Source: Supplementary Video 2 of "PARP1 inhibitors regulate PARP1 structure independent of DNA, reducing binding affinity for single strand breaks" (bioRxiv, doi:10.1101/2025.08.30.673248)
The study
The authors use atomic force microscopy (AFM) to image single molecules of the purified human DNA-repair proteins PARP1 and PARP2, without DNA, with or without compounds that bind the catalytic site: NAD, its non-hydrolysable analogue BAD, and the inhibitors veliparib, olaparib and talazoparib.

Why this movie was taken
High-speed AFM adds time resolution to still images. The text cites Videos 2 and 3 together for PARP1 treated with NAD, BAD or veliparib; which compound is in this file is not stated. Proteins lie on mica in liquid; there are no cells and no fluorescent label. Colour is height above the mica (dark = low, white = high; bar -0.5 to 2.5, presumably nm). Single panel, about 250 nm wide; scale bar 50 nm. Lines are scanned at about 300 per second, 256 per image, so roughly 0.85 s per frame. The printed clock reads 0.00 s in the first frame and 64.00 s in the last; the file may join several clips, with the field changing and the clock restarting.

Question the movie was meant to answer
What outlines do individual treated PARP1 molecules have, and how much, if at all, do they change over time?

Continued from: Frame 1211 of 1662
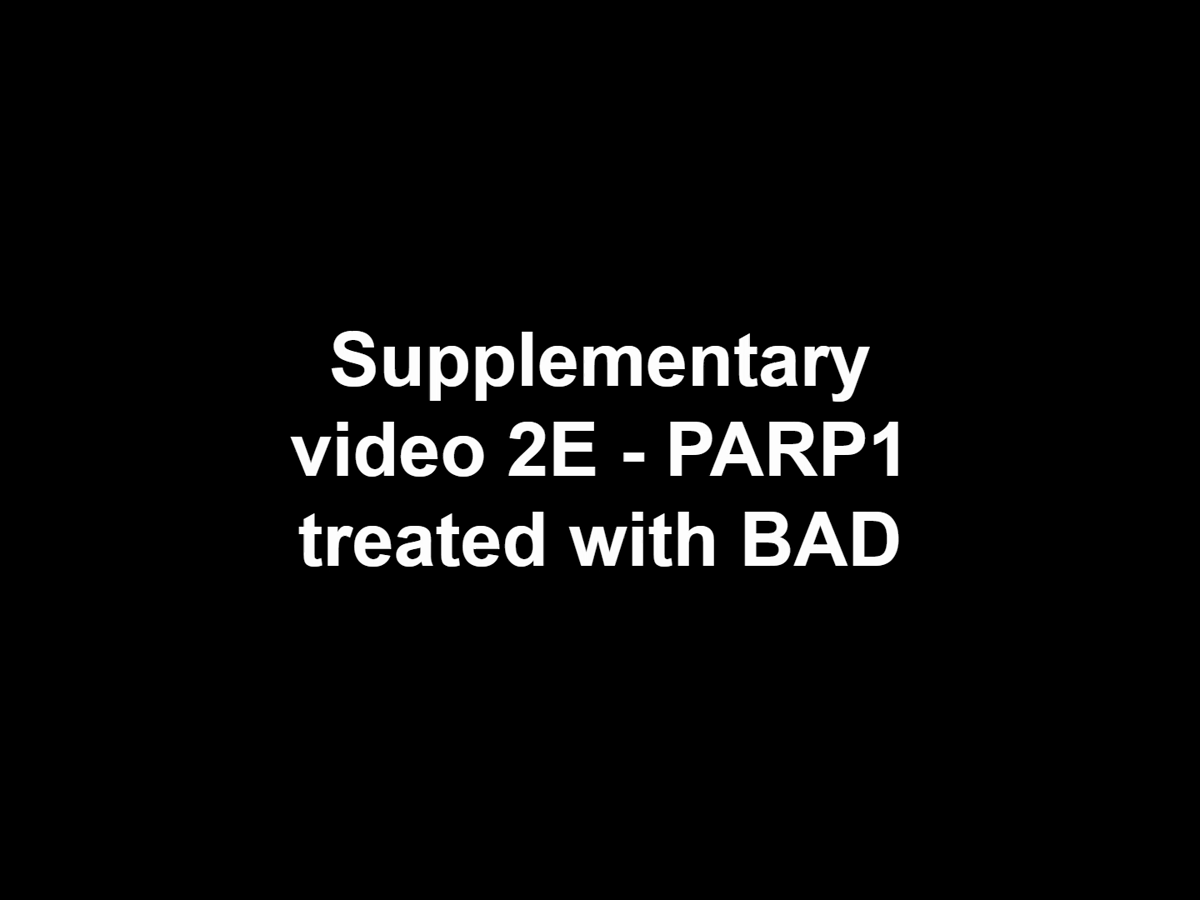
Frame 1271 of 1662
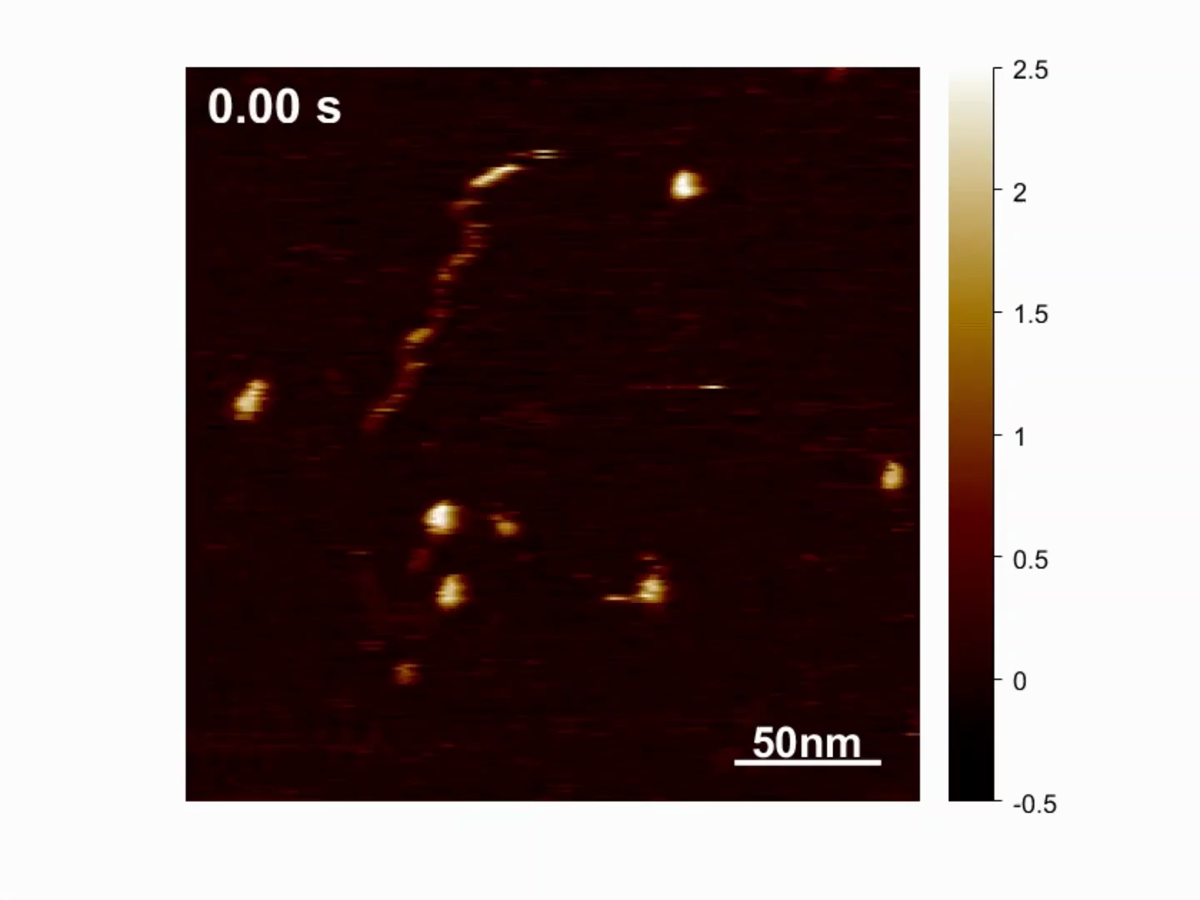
With BAD present in this second recording, several PARP1 molecules start compact, but the population is again mixed. Globules about 8–12 nm wide and roughly 2 nm high or more lie at upper right, far left, far right and in a pair below centre. That pair sits about 25 nm apart with faint material between, so it could be two packed proteins or separated parts of one. To its right, a tall body with a low projection above and a single-line streak reaching about 15 nm sideways suggests a mostly gathered PARP1 with a mobile segment.

The beaded track above the pair spans well over 100 nm, far longer than the 25–35 nm chains seen before, so it is unlikely to be one folded PARP1. It may be a protein sliding or pushed by the tip during the scan, several molecules in a row, or contaminating DNA. Whether it persists should help separate these. Compact shapes look prominent here, but one frame cannot show their stability or credit BAD.

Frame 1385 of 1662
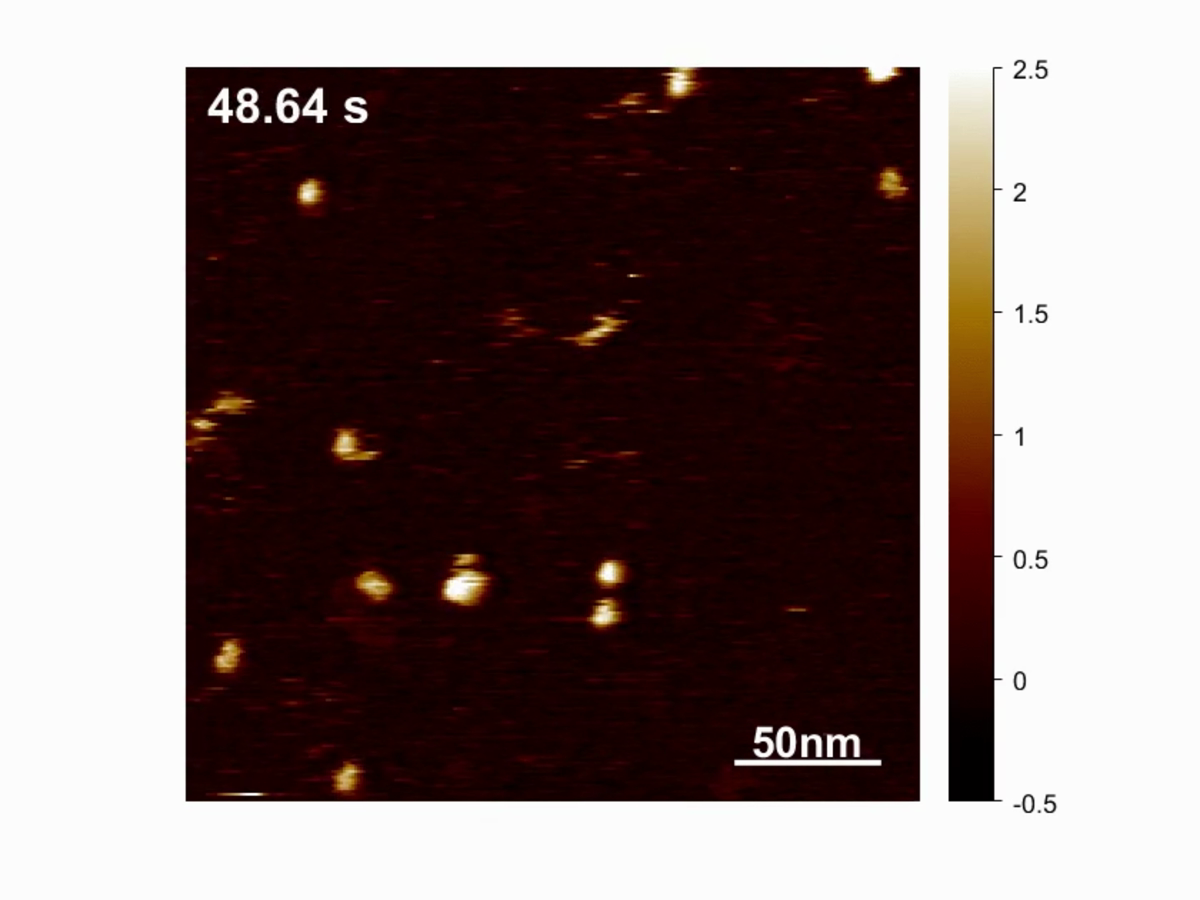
With BAD present, some PARP1 molecules again stay compact for tens of seconds while neighbours rearrange or come and go. The upper-right globule stays compact through 33 s, with steady size and a brief satellite at 17 s, and is gone from its place at 35 s; whether a spot about 47 nm away is the same protein after a hop cannot be told. The right-hand molecule is probably the same from 9 s and mostly compact. At 47 s a broken chain about 60 nm long leads up to it, and at 49 s two spots stand about 14 nm apart, so the second is most likely a protein that slid in.

The pair below centre does not close steadily: its spacing falls from about 26 to 16 nm by 3 s, returns to 26 nm by 12 s and narrows again, as expected for two separate proteins. After streaks at 20 s, one body there is by 24 s about three times the volume of a typical single globule, and at 41 s it adjoins a hooked chain. Several proteins have probably clustered, so shapes here should not be read as one PARP1 folding.

The long beaded track is gone by 1.3 s, leaving a compact body near its tall end, which fits one protein sliding during the scan and argues against stably bound DNA. Open chains persist at 49 s; BAD does not keep every molecule closed.

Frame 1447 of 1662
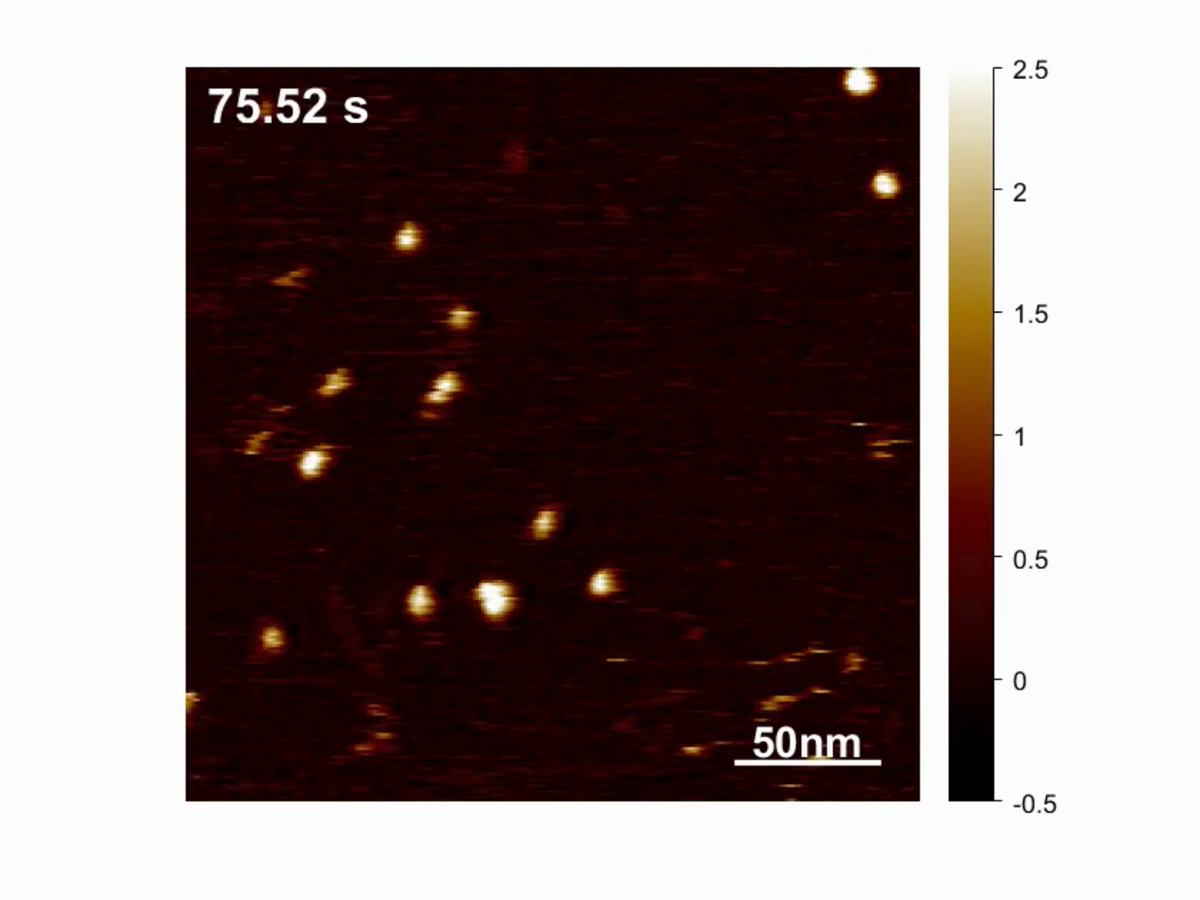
With BAD present, several PARP1 molecules settle into compact forms lasting tens of seconds, while others still change outline or move. At upper right, one globule is compact with steady size from about 50 s to 76 s, having looked lower and looser just before; a taller one beside it lies across the image edge, so its full outline is unknown.

Of the two right-hand spots 14 nm apart, the lower becomes a side lobe at 50 s and is gone by 51 s, while the upper remains a compact globule of unchanged volume to 76 s. This confirms that a second protein briefly visited, rather than one molecule's domains separating. A low chain about 40 nm to the right at 51 s may be the visitor leaving.

The broad body below centre stays ragged and about twice the volume of a single globule, is bridged to its left neighbour at 67 s, then stands about 25 nm from it. That neighbour changes from low and loose to taller and compact, probably by gathering its domains. The tailed molecule at centre-left becomes elongated, then two-lobed at 72 s and compact at 76 s, though a new spot nearby leaves splitting possible.

Low chains at lower right show that open forms persist, so compaction is not universal, and BAD's role remains unproven.

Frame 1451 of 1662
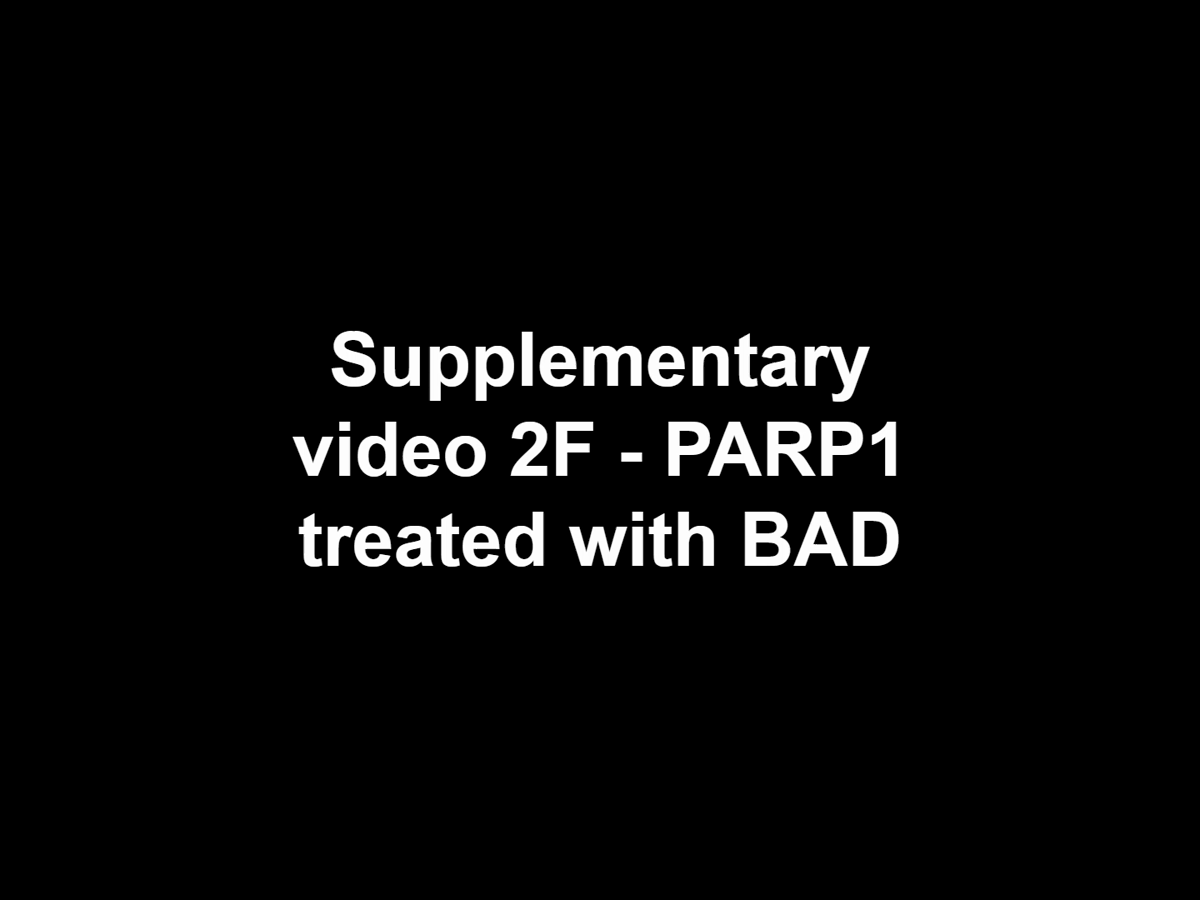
No PARP1 changes shape here: the second BAD clip ends at about 76 s with compact globules beside low, open chains, and a title card introduces 2F, a third recording with BAD. No molecule can be followed across the break.

The two BAD clips so far agree on a pattern: some PARP1 molecules stay gathered for tens of seconds, while others remain open or switch form. One reading is that weak contacts between domains hold the compact form and sometimes give way. Another is that only some molecules hold BAD; these may be few, because in other work BAD did not detectably bind full-length PARP1 without DNA (PMC5829251). Outlines alone cannot separate these.

In 2F, well-isolated molecules will be most useful, since the crowding in 2E made neighbours hard to tell from separated domains. Even a third similar clip would show repeatability, not that BAD causes compaction.

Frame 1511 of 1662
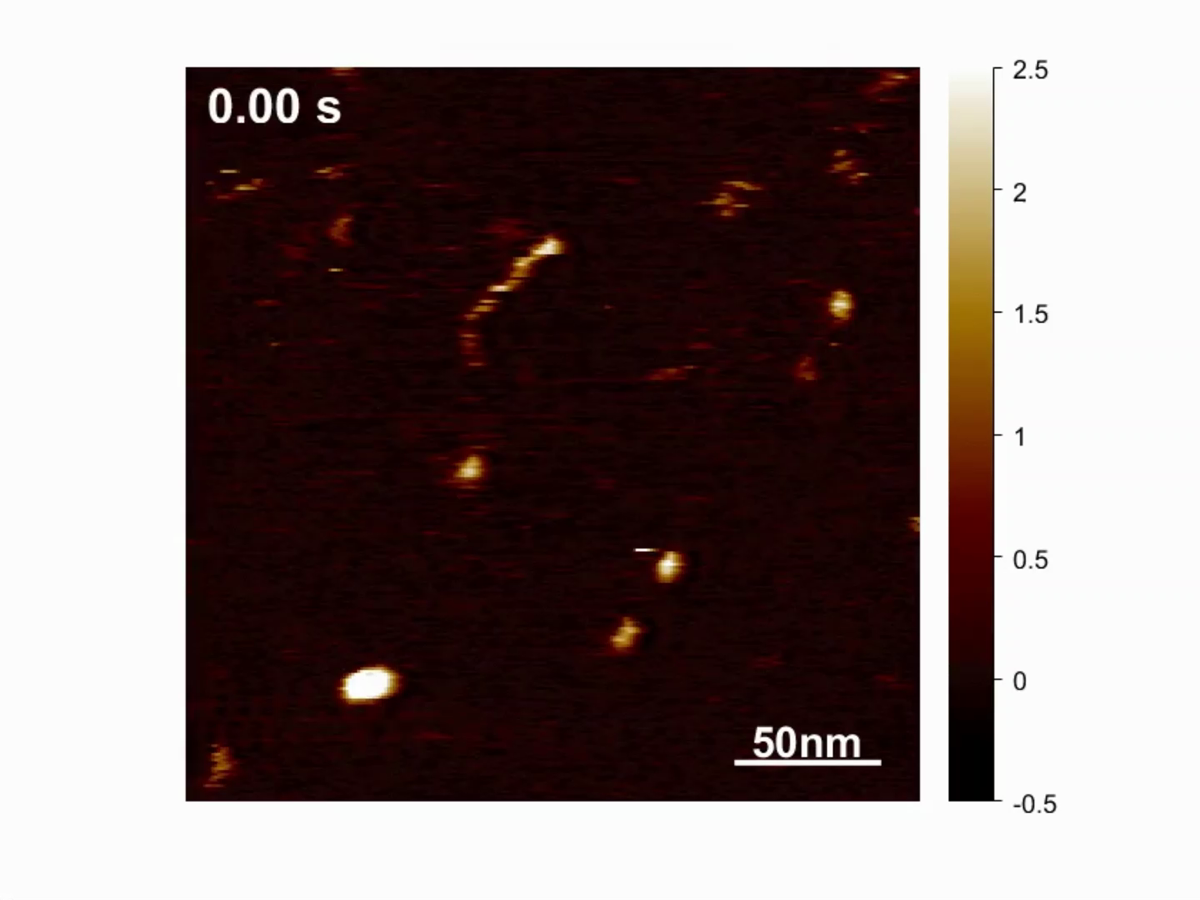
In this third recording with BAD, PARP1 again starts as a mixed population, so the coexistence of closed and open forms is repeatable. Small globules about 8–10 nm wide, left of centre, at the right and below centre, probably have most domains packed together. The one below centre has a tall single-line streak beside it, suggesting a segment or a passing protein that moved within one scan line. Its neighbour about 27 nm away is likely separate, though a thin linker cannot be excluded.

Low, broken clusters along the top, some nearly 20 nm across, look like open molecules with mobile domains. The curved track, roughly 50 nm long and tall at only one end, exceeds the usual chains; it may be one protein sliding during the scan, or several molecules end to end. The lower-left body, about 20 by 12 nm and at least 2.5 nm high, has more than three times the volume of a small globule even with its top cut off by the height scale. It is probably a cluster of three or more proteins, so it should not be counted as one compacted PARP1. Stability remains to be seen.

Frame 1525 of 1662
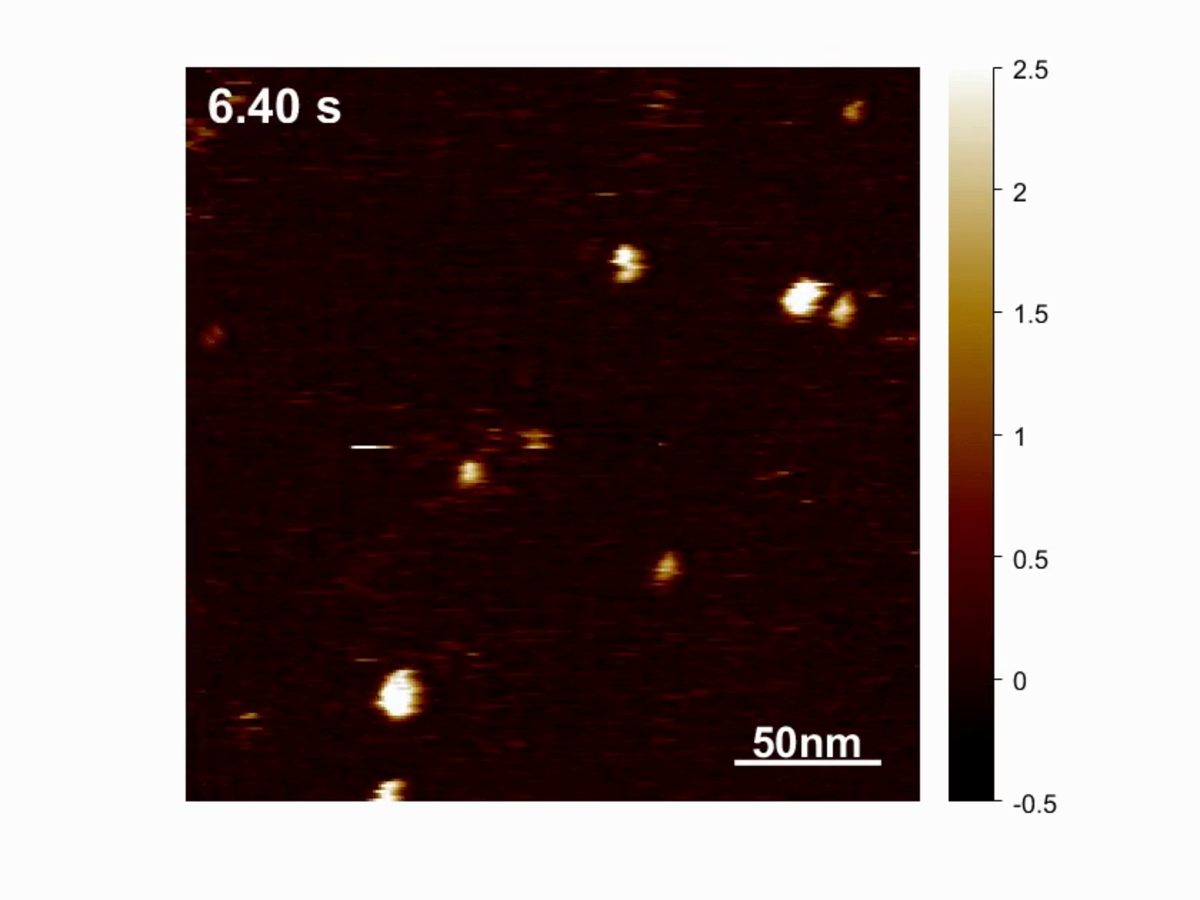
With BAD present, three small PARP1 globules stay compact for these 6 s, while more loosely held proteins move or leave within about a second. The globules left of centre and at the right barely change. The one below centre stays in place but looks lower by 6.4 s, while its neighbour is gone by 1.3 s, so they were probably separate proteins.

The long curved track is also gone by 1.3 s. A compact body remains at its tall end, shifts about 25 nm by 4–5 s while its neighbours hold still, loosens, and ends two-lobed. This favours a protein sliding across the mica over a stable filament.

Beside the right globule, a tall body appears with streaks at 3.8 s, is lobed at 5.1 s and rounded by 6.4 s, probably a newly landed protein or small cluster settling. The large lower-left body becomes two-lobed, then rounder, consistent with two or more proteins shifting against each other. Neither tall body is clear evidence of BAD compacting a single PARP1.

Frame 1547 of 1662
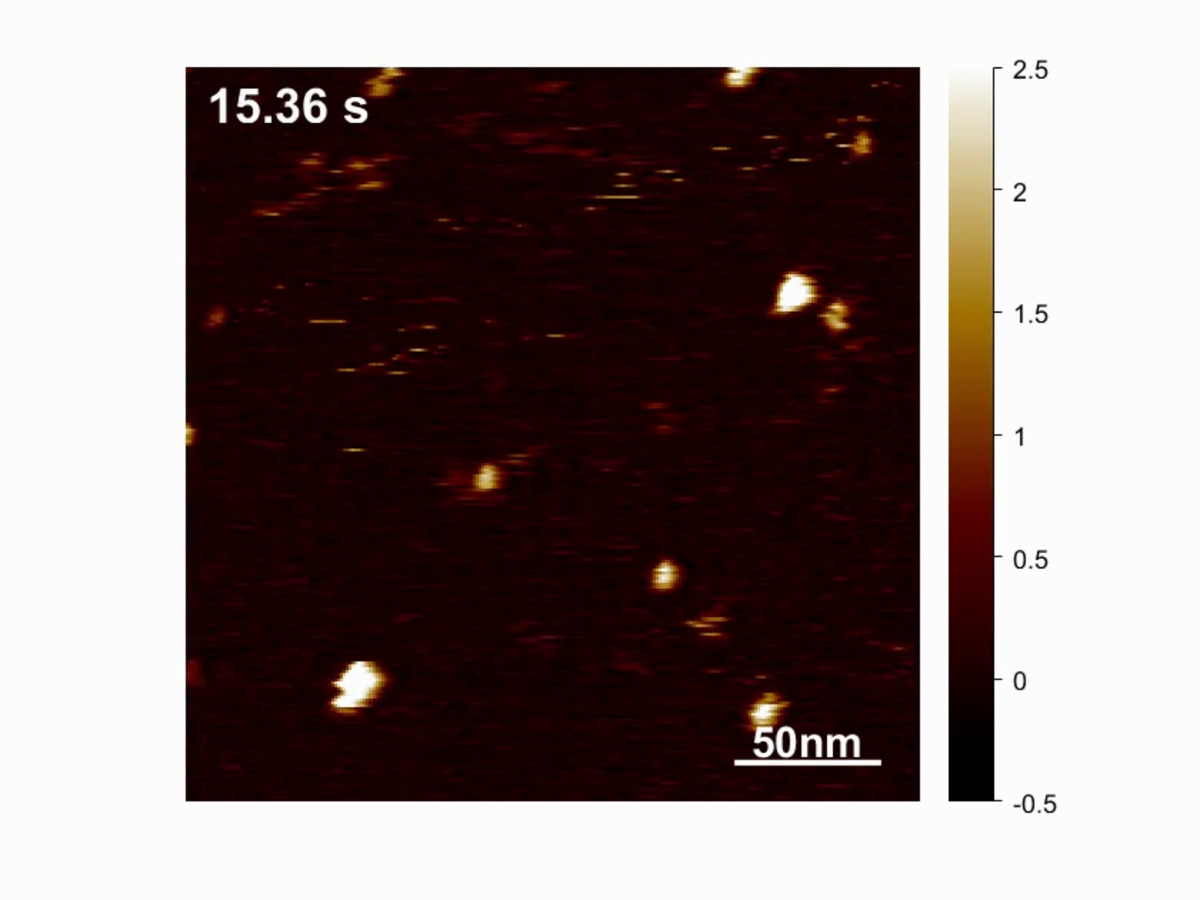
With BAD present, this field now separates into settled, compact PARP1 and proteins that roam the mica. The globules left of centre and below centre stay compact through 15 s. The first repeatedly shows faint, low fringes, perhaps a mobile domain brushing the surface; the second regains its height, so its earlier lowering was brief.

The two-lobed molecule above centre, probably the one seen sliding earlier, becomes a chain about 35 nm long at 9.0 s, then is compact again by 11.5 s near the chain's upper end and moves to the top edge by 15 s. Its domains may spread and regather as it travels, but sliding during the scan could draw the same trail.

Small proteins appear at upper left and lower right by 11.5 s and shift over 30 nm within 1.3 s; only scattered streaks remain near the first at 15 s.

The large lower-left body keeps changing outline and orientation without separating, as expected for a loose cluster. Weak surface attachment may explain as much of this variation as BAD does.

